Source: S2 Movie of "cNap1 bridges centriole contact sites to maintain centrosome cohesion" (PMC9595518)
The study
In interphase, two mature centrioles can associate as a single centrosome, which is called centrosome cohesion. The author uses live imaging, expansion microscopy and protein targeting in human cells to ask how this is maintained, looking at cNap1 and at rootlets, fibres around the centrioles that contain rootletin.

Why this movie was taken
It is part of the basic description of how proximal centrioles and rootlets behave in untreated living cells. Human U2OS cells were genome-edited so that both proteins are tagged at endogenous levels: rootletin-meGFP (rootlet fibres) and cNap1-mScarlet-I (proximal ends of centrioles). The movie caption does not state the colours; green is presumably rootletin and red cNap1, with yellow where they overlap. Single panel, small field, two-colour Airyscan imaging at 37°C. Each frame is a sum projection of a z-stack, 12 s apart; 19 frames, so about 3.6 min. No clock or scale bar is visible in the frames supplied.

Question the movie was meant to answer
How are the rootletin and cNap1 signals arranged, and do their shapes and relative positions change over time?

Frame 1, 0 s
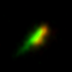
This interphase U2OS cell is apparently holding its two mature centrioles together as a single centrosome. The centriole barrels are unlabelled, so they must be inferred from cNap1, a large coiled-coil protein at their proximal ends. In earlier work, cNap1 anchors rootletin there, and rootletin assembles into fibres, the rootlets. Rootlets from the two centrioles are thought to entangle and keep the pair together until mitotic kinases, notably Nek2, dismantle the link so that the spindle poles can separate. Because both proteins are tagged at endogenous levels, the movie can test whether this linkage is rigid or whether its fibres and anchoring sites rearrange within minutes.

At the start, cNap1 is concentrated in two closely spaced patches along one side of a dense rootletin bundle, one near its tip and one farther back. They probably mark two proximal ends joined by the rootletin running between them, which would be a cohesive state. Rootletin also extends well beyond the cNap1 sites as a fainter, tapering tail, so the rootlet is more than a short bridge between centrioles. The overlapping signals fit close association, but a summed projection can superimpose structures at different depths, so overlap alone does not establish contact.

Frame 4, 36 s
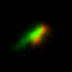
The linked assembly pivots while the two centriole ends stay together. The dense rootletin bundle, its fainter tail and the line joining the two cNap1 patches all turn the same way, with most of the turn in the last 12 s. This suggests that rootlet and centrioles are mechanically coupled and swing largely as one body, probably pushed by microtubule forces or cytoplasmic movement. Tilting in depth could contribute, because the projection hides it.

The coupling is not perfectly rigid. The rootletin tail is broader at 36 s, perhaps because its fibres have splayed or rolled, and the rear cNap1 patch stands out more clearly from the bundle. That patch also stood out at 12 s and merged again by 24 s, and the spacing between patches fluctuates without steadily increasing, so there is no sign of cohesion being lost. Rootletin exchanges slowly in earlier work, so bending and reorientation of existing fibres explain these rapid changes better than disassembly and regrowth.

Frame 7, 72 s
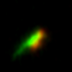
The rootlet flexes while its attachment to the centriole ends holds. By 48 s the fainter rootletin tail has curved sharply relative to the dense bundle, and its far end swings several times farther than the bundle moves, so the force apparently acts on the tail itself and not only at the centrioles. By 60 s the tail is nearly straight, and it stays so at 72 s. A bend that largely relaxes within about 12 s suggests a flexible, perhaps springy fibre under fluctuating force, rather than one being rebuilt. The tail also ends narrower than at 36 s, so the earlier broadening was reversible, consistent with fibres splaying and regathering or the rootlet rolling.

Meanwhile the whole assembly drifts tailward, mostly after 48 s, with bundle and cNap1 sites turning modestly in the same sense, which supports mechanical coupling. The rear cNap1 patch sinks into the rootletin signal by 60 s and is somewhat clearer at 72 s, while its distance from the front patch merely fluctuates. The proximal ends therefore probably shift or tilt around the rootlet without losing cohesion, though the projection cannot separate tilt from true sliding. Microtubule motors or cytoplasmic motion may supply the force; neither is labelled here.

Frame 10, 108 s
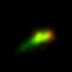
The rear centriole end changes its position relative to the rootlet, most simply because the linked assembly rolls about its long axis. At 72 s the rear cNap1 patch lies beside the rootletin bundle. By 84 s it largely overlaps the bundle, and at 108 s it coincides with the bundle's rear part, with a faint fringe on the opposite side. The front cNap1 stays at the tip, broadening into a cap. The line between the two sites turns by almost 50°, about twice as far as the dense bundle and several times as far as the tail, so in this interval the centriole ends reorient against the rootlet. The rear end could instead be swivelling on a flexible attachment, which a projection cannot exclude.

By 108 s the dense rootletin shows two lobes joined by a continuous bridge and angled against the tail, perhaps two centriole-anchored fibre sets seen from a new side. The assembly has also moved tip-first, reversing its earlier drift, as expected under fluctuating forces; that travel is over by 96 s, and the last 12 s bring mainly rotation. The cNap1 sites remain close, so cohesion apparently tolerates this reorientation.

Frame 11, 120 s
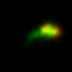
The centrosome makes its quickest move so far, travelling mainly tip-first in 12 s by about the distance between its two cNap1 sites, some two-thirds of the dense rootletin bundle's length. Both cNap1 sites and the far end of the rootlet tail move with it, so the rootlet is carried along with the centriole ends. Microtubule-based pulling or a cytoplasmic surge could drive this.

The rootlet bends more sharply as it moves: the dense bundle swings by about 25° while the tail as a whole largely keeps its direction, leaving an arch. Rootletin falls off more abruptly where bundle meets tail than it did at 108 s, but the junction is no dimmer than the tail beyond it, so the fibre appears continuous. This favours a flexible region between bundle and tail; the steeper fall could come from thinning or tilt in depth.

The rear cNap1 now emerges on the arch's outer side, where only a fringe showed at 108 s, continuing the apparent roll or swivel. Fast motion during acquisition could offset the two signals, but one uniform shift would not readily explain the different displacements at the two ends. The cNap1 spacing is little changed, so cohesion apparently withstands the move.

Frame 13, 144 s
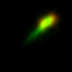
The rootlet straightens and both centriole ends stay attached. Between 120 and 132 s the arch opens: the dense rootletin bundle swings back toward the tail's line, carrying the front cNap1 through a wide arc, while the rear cNap1 and far tail shift much less. By 144 s a smaller turn leaves the bundle and a narrower tail nearly collinear, and the tail's faint tip is almost where it was at 120 s. The bend is thus reversible and concentrated near the bundle–tail junction. Elastic recoil could explain this, but so could a sideways pull on the front centriole, with the tip perhaps held or slowed by drag; tilt in depth may add to it.

The fall in rootletin at the junction is gradual again, which fits an intact fibre throughout. The distance from rear cNap1 to tail end grows by roughly a tenth, as the opening of an arch would produce, so marked stretching need not be invoked, although a small stretch or change in tilt cannot be excluded.

The rear cNap1 sinks into the bundle at 132 s and shows a faint outer fringe again at 144 s, which fits back-and-forth rocking better than a steady roll. cNap1 spacing is about the same as at 120 s, so cohesion appears to persist.

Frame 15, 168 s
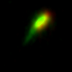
The rear centriole end crosses back to the rootlet flank it occupied at 72 s. Its cNap1 shows as an outer fringe on the opposite side at 144 s, mostly merges with the rootletin bundle at 156 s, and emerges on the original side by 168 s. This return supports back-and-forth rocking or swivelling over continuous rolling. The bundle shifts sideways by a similar amount in both 12 s steps, yet the rear cNap1 stands off the flank only after the second, so a delay between the two imaging channels does not explain the crossing.

The front cNap1 stays near the tip but now projects somewhat more beyond the dense rootletin, as if the end has tilted on a flexible attachment. The line joining the two cNap1 sites turns far more than the bundle does.

The rootlet is carried sideways at its dense end while the far tail finishes near where it started, so the tail pivots and a shallow bend reappears at the junction. This again marks that region as flexible, and the tail's faint tip has now kept nearly the same place since 120 s, as if transiently held or slowed by drag. In earlier work on cohered centrosomes, the outer ends of rootlets likewise pivot about more stable proximal ends (PMC5918241). cNap1 spacing dips at 156 s and recovers, and the rootletin bundle between the sites remains continuous, so cohesion apparently survives.

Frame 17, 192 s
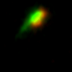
The rootlet bends back through straight while both centriole ends stay attached. At 168 s the tail angles one way from the dense rootletin bundle. By 180 s the bundle and tail have turned in opposite senses, slightly reversing the bend, and by 192 s they are nearly collinear again. Flexing in both directions argues against a fixed kink and fits a flexible junction driven by fluctuating forces, although changing tilt could contribute.

The assembly moves tip-first and sideways by 180 s, then back tailward while still drifting sideways, and this time the tail end travels too, ending its stay in one place. By 192 s the rootlet looks shorter and its dense bundle stubbier, probably because it has tilted in depth, since fibre loss this fast would be surprising. The faint end broadens and looks forked at 192 s, perhaps fibres splaying as at 36 s.

The rear cNap1 separates further from the bundle on the flank it regained by 168 s, and the front cNap1 now sits on the tip's same side, much as at the start. cNap1 spacing widens at 180 s and returns to its 168 s value, so the ends are reorienting around the rootlet without sign of lost cohesion.

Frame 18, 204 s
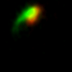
The rootlet bends into a smooth arc as the whole assembly is carried sideways, away from the flank bearing rear cNap1. The tail end travels almost as far as the dense rootletin bundle, so the tail is not simply left behind. The arc forms because bundle and tail turn in opposite senses: the bundle rotates by about 15° one way and the tail the other. A force with different strength along the rootlet could do this, but the movie does not show where it acts. The near tail remains aligned with the bundle and the curve lies farther out, so flexibility is not confined to the bundle–tail junction; the outer fibres bend too.

The line joining the cNap1 sites does not follow the bundle's turn, and rear cNap1 protrudes farther from the flank. The centriole ends have therefore reoriented against the rootlet once more, by swivelling or by tilt in depth. Weaker cNap1 signal seems to bridge the two sites, but it looked just as continuous at 60 and 84 s, when they were also close in projection. Unresolved blur is the likelier cause, so a new physical cNap1 link cannot be inferred. cNap1 spacing is slightly shorter but within its earlier range, consistent with cohesion surviving another fast displacement.

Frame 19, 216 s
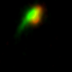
The rootlet partly recoils from its arc while both centriole ends stay attached. The dense rootletin bundle swings back toward the flank bearing rear cNap1, recovering about two-fifths of its last displacement, and the bend falls to about half. The tail's faint end moves the same way and somewhat farther than the bundle. Stored elastic bending could drive this, although a reversed pull on the assembly would look similar.

Rear cNap1 stays clear of the bundle, only slightly closer, although the sideways motion has reversed. The offset therefore reflects where this centriole end lies rather than a delay between imaging channels. Both cNap1 sites shift somewhat tipward relative to the dense rootletin, and the front one projects slightly farther beyond it, consistent with tilting on flexible attachments. Weaker cNap1 signal still spans the flank, but unresolved blur remains possible.

Over the 3.6 min, rootlet shape and centriole orientation change within single 12 s intervals, yet cNap1 spacing stays between about four-fifths and six-fifths of its starting value and ends slightly below it. This cohesion therefore looks like a flexible, continuous tether, though the movie does not test whether rootletin is required.

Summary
In this interphase cell, two cNap1 sites, presumably the proximal ends of the two mature centrioles, stay close together beside a shared rootletin bundle. In earlier work, cNap1 anchors rootletin, and rootlets from the two centrioles entangle to link the pair. Here one cNap1 site stays near the bundle's tip and the other near its rear, where a fainter rootletin tail begins. The assembly turns by 36 s, drifts tailward by 72 s, then moves tip-first, fastest at 108–120 s. The rootlet bends and straightens repeatedly: it arches at 120 s, is nearly straight by 144 s, arcs again at 204 s and partly recoils by 216 s. Rear cNap1 moves from one flank of the bundle to the other between 72 and 120 s, rocks, and returns by 168 s. Spacing between the cNap1 sites fluctuates by about a fifth without a sustained increase. Cohesion therefore looks like a flexible tether under fluctuating force, probably from microtubules or cytoplasmic motion, neither of which is labelled.

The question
The movie answers the question clearly for projected shape and position, but only partly for true 3D arrangement. Two cNap1 patches border and partly overlap a dense rootletin bundle, and rootletin alone continues as a tapering tail (0, 72, 216 s). Both signals change within 12 s: the rootlet bends and recoils (108–144, 192–216 s), while rear cNap1 switches flanks over longer spells (72, 120, 168 s). The offset between the signals does not follow the speed of movement, so channel delay is not its main cause. The basic layout persists, with two nearby cNap1 sites and a continuous rootlet. Summed projections cannot separate tilt or roll from swivelling, prove contact, or give true spacing. A companion movie of the same two proteins shows several rootlets fanning out from two cNap1 sites, so this single-tailed layout is not the only one. One centrosome, without perturbation, cannot show that rootletin or cNap1 is required for cohesion.

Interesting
1. Rootletin density drops near rear cNap1 (0, 72, 216 s). Fibres from both centrioles may overlap in the bundle, leaving fewer in the tail. I am fairly sure of the drop, although its size is hidden because the bundle's brightest part is clipped, and unsure of its cause. Expansion microscopy with a centriole-wall marker could trace each fibre set to its centriole.

2. Rear cNap1 changes flank and returns while front cNap1 stays near the tip (72–168 s). This could reflect a swivelling attachment or rocking of the whole assembly. The flank change is fairly certain, the mechanism is not. Fast 3D imaging with simultaneous channels and a marker of the centrioles' distal ends would separate the two.

3. The tail's faint tip keeps nearly the same place from 120 to 168 s while the bundle swings, yet at other times it travels with the bundle (120, 180, 204 s) or swings farther than it (36–48 s). The tail may be transiently held and at other times pushed directly, or may simply respond to drag and flow. I have low confidence in anchoring. Imaging with microtubule and actin markers, then depolymerizing each, could test it; laser-cutting the tail would show whether it restrains the centrioles.

